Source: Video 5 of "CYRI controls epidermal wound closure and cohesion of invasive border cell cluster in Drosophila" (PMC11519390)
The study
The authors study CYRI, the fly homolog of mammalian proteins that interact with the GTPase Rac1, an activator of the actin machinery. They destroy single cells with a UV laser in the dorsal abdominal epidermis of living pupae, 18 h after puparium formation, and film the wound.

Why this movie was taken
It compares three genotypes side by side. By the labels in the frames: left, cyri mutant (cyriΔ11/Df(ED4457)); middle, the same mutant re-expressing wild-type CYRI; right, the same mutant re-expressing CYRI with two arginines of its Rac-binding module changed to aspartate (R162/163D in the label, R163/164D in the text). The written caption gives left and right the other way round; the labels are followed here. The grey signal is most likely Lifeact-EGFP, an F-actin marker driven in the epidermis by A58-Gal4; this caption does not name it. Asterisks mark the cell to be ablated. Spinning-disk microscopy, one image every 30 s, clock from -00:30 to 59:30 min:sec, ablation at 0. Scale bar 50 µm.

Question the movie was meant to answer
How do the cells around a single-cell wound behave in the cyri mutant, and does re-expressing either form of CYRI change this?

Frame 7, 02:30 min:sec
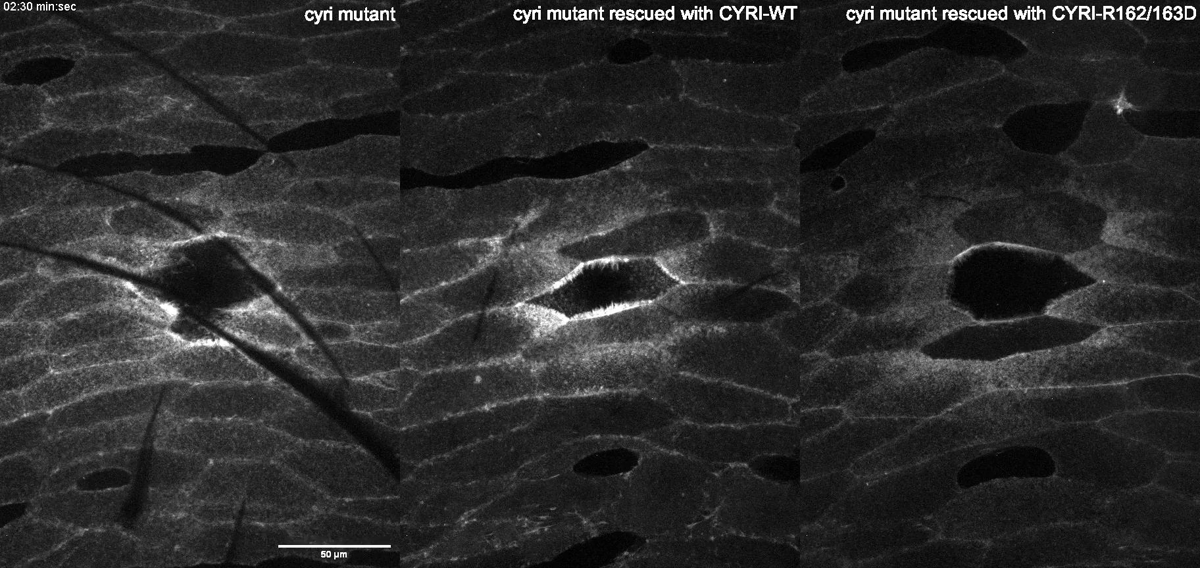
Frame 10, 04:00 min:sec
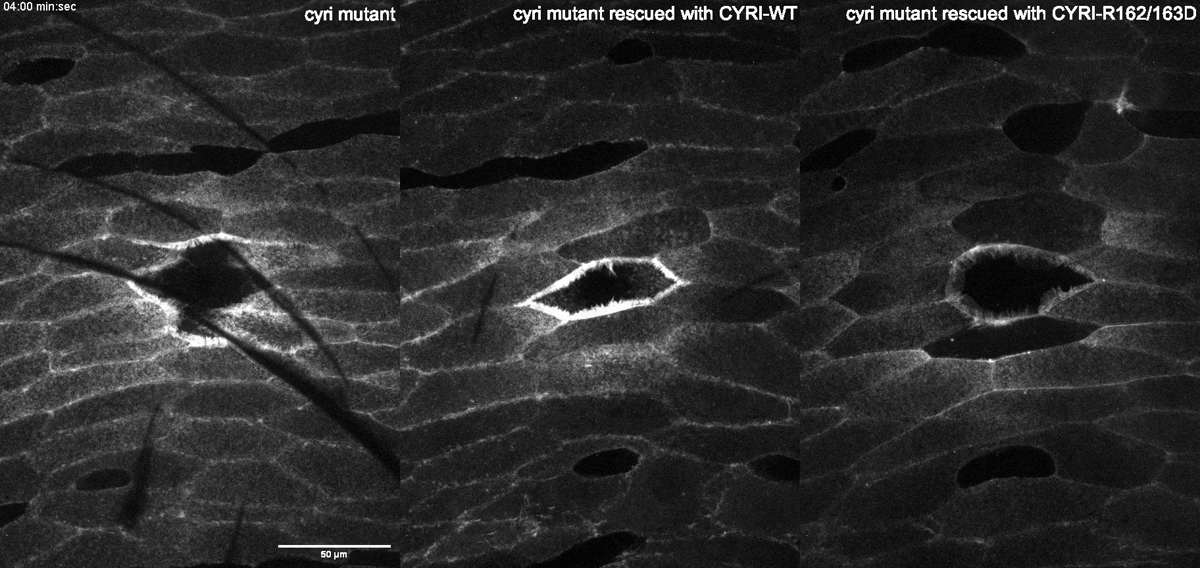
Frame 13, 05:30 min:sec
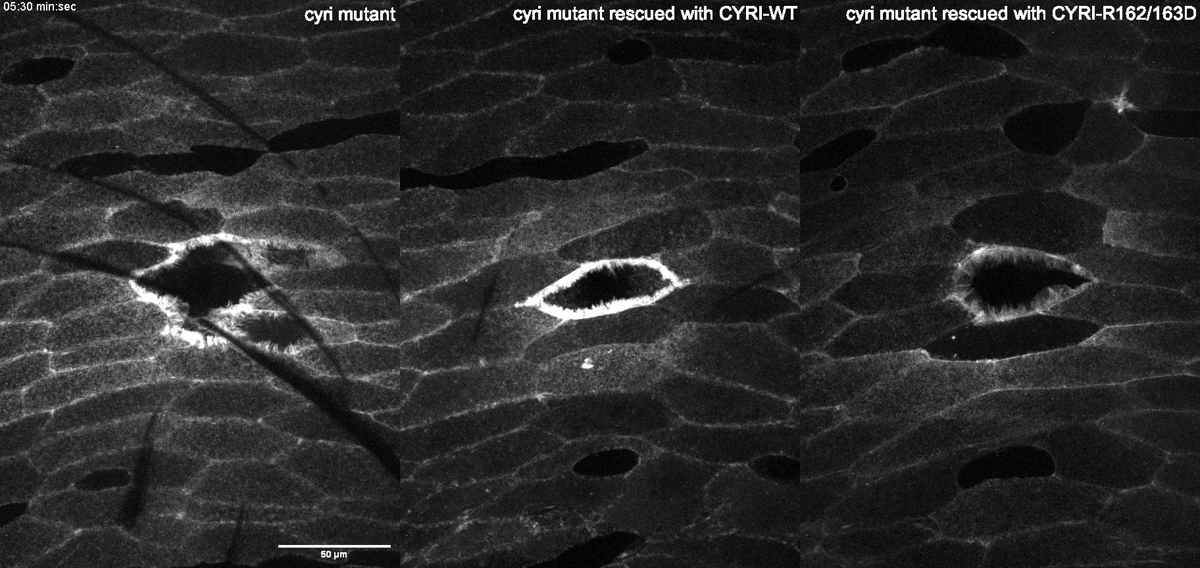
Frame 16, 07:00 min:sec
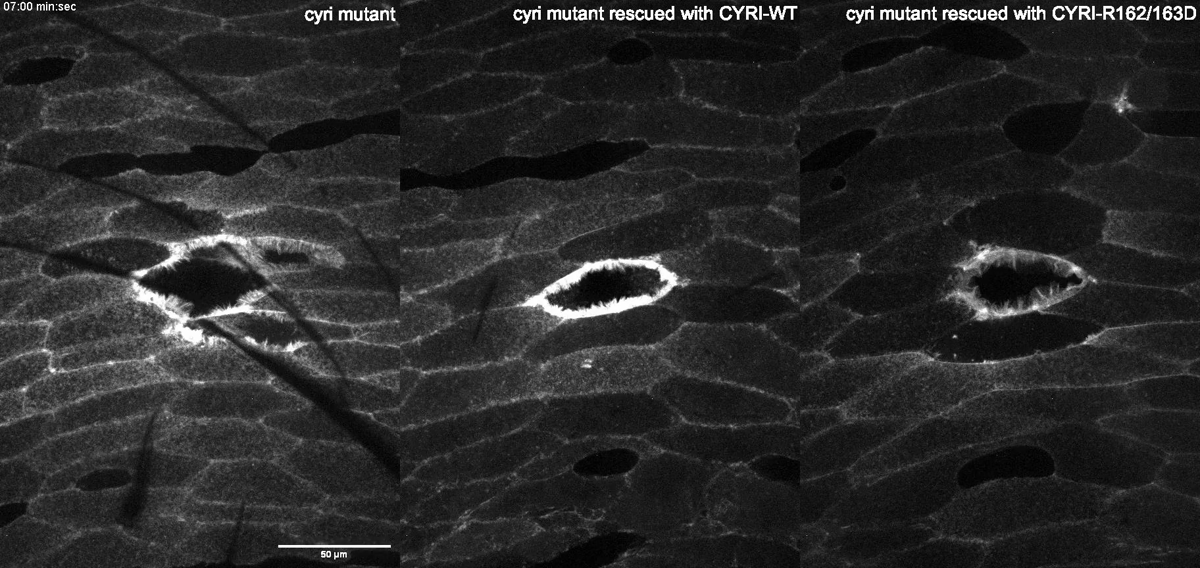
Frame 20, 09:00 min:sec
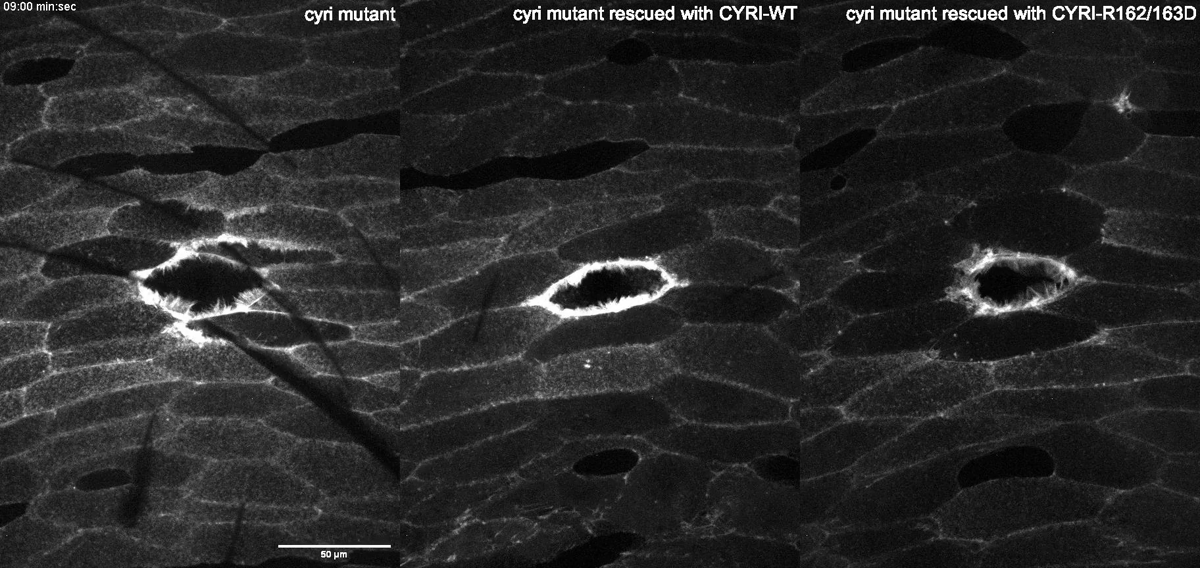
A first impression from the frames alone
Live cells around the wound lose interior F-actin signal for the rest of the hour, with sharp limits at cell borders. Seen: after an early diffuse rise, whole cells next to the wound turn dark while their borders stay intact and later brighten. The dark area stops at cell borders and does not grade off with distance. It shows no clear recovery by 59:30. Inference: each cell seems to switch to an actin-poor interior, perhaps because its limited actin or Arp2/3 pool is drawn to the edge, or because damage calcium drives cortical disassembly. Loss of soluble Lifeact through membrane damage is the main alternative, especially for the cell below the arginine-mutant wound, which blackens between about 01:30 and 02:30. The background does not predict so long a refractory state.

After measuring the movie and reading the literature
Cells beside a wound dim in their middles
After one fly skin cell is destroyed, 37 of 41 measured pieces of the surrounding cells lost more than a fifth of the actin-marker signal in their middles within half an hour, while marker built up at cell edges; none of 20 did so in three single wounds where actin-branching genes were knocked down.

What cannot be tested comes first: these movies show Lifeact, not actin itself, and no inert soluble protein was filmed in the same cells. So the dimming is established, its cause is not.

After an early flush, cells touching the wound become dark inside. At 30 min 19 of 20 adjacent segments in this movie are below 0.8 of their starting signal, against 2 of 129 far cells. The limit is sharp at most borders: the outer neighbour is clearly brighter in 33 of 38 pairs, though one cell shows no raw step. Recovery is partial in both rescue panels and almost absent in the mutant. The first reader tied the spread beyond the first row to the mutant; it occurs in 2 of 11 mutant second-row segments and 3 of 12 wild-type ones, so that part fails.

The dimming follows all eight distinct WAVE/Arp2/3-competent wounds in three movies, 37 of 41 segments; the other four are three segments containing lamellipodium and one at 0.87. It is therefore not a CYRI phenotype. In the wave, arp2 and arp3 RNAi wounds it is seen in 0 of 20 segments at 30 min, and in 3 of 20 at 55 min. That is one wound per genotype, two of them brighter at the start, so dependence on Arp2/3 is suggested rather than proven.

Where does the signal go? Summed signal over the first ring does not drop below 0.97 of baseline while more of it sits in bright structures. This argues against leakage. It is not a clean balance: the sum first rises to 1.21-1.37. Later the wound edge shrinks to 0.28-0.44 of its peak while interiors regain only part. Two other GFP reporters mostly keep their interiors: 1 of 24 segments below 0.8. But MBT-GFP in cyri RNAi falls to 0.82-0.86 of far cells in 3 of 3 segments, and both reporters also go to the edge. They weaken the leak reading without excluding it for single cells, such as the R->D lower cell that loses 25% in one frame.

I favour redistribution within cells. Probe depletion and true cortical transfer remain about equally likely; calcium-driven disassembly is behind them.

The source paper's wound figures and the text read do not report the interior. The nearest opened paper, PMC9076686, proposes reorganisation of existing cortical networks after a calcium burst in this same wound. New here are the counts, the duration and the RNAi contrast. Phalloidin with a soluble red protein would decide.

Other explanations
1. Probe depletion only (sub-case): about 35%. For: finite soluble probe, new filaments. Against: it gives no simple account of brighter segments keeping less, not more, within competent wounds (rho -0.40 to -1.00 in the 6 wounds tested, n 4-7 each), though frame-3 flush and regression to the mean could cause that.
2. Real transfer of cortical actin (sub-case): about 30%. For: WAVE/Arp2/3 dependence; the lab's model of reorganised cortical networks. Against: no direct test.
3. Calcium-driven interior disassembly without transfer: about 20%. For: early flush; deficit outlasts the edge peak; territory total is not a clean balance. Against: 0/20 in RNAi wounds, where calcium was not filmed.
4. Leak through damaged membranes: about 5% as general cause. Against: territory total; MBT-GFP interiors 0.93-1.01 of far in control (0/6 dim). Against my use of this control: in cyri RNAi, MBT-GFP falls to 0.82-0.86 of far (3/3 segments, far SD 0.31); Abi-GFP reads 0.85-1.03 and 0.79-1.02. These sensors also move to the edge and are from other animals, so they are not inert controls.
5. Focus, axial shift, bleaching, display: about 10%. Far cells 2/129 dim in the main movie, 10/358 in all competent wounds, argue against bleaching; an axial shift of front-row cells is not excluded.

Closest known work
PMC9076686 (opened; wound section read): same lab, tissue and single-cell wound. Lifeact lamellipodia peak at 5-10 min; calcium rises first in front-row cells; it suggests transient remodelling of cortical actin and a model that existing networks are reorganised; rows further back extend lamellipodia. What is left as new: an hour-scale, cell-bounded interior deficit with counts, and its near absence at 30 min in WAVE/Arp2/3 RNAi wounds.
PMC10918254 (opened by keyword): in Xenopus gastrulae wounding gives neighbours a burst of apical F-actin for about 30 s, then a junctional rise that outlasts it while apical F-actin returns to rest. Same order as the early flush and later bright borders; no lasting interior deficit in passages read.
PMC7225088 (opened by keyword): fly embryo wounds, edge F-actin and calcium; interior loss not found in passages read.
PMC4961066 and PMC10152149 (listings only): competition for actin and a limited monomer pool as general principles.

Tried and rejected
Mutant-only second-row dimming: rejected; second row is dim in 20/91 segments over all competent wounds, against 10/358 far and 0/33 second-row RNAi segments. Bleaching as cause: rejected by far cells. Strict edge-interior reciprocity: not found. Closed-pool mass balance: not met. CYRI effect on depth of loss: not claimed, one wound per genotype. MBT-GFP as a clean leak control: downgraded. V6 plot in a check had inverted contrast; a check stopped partway and was rerun as a check.

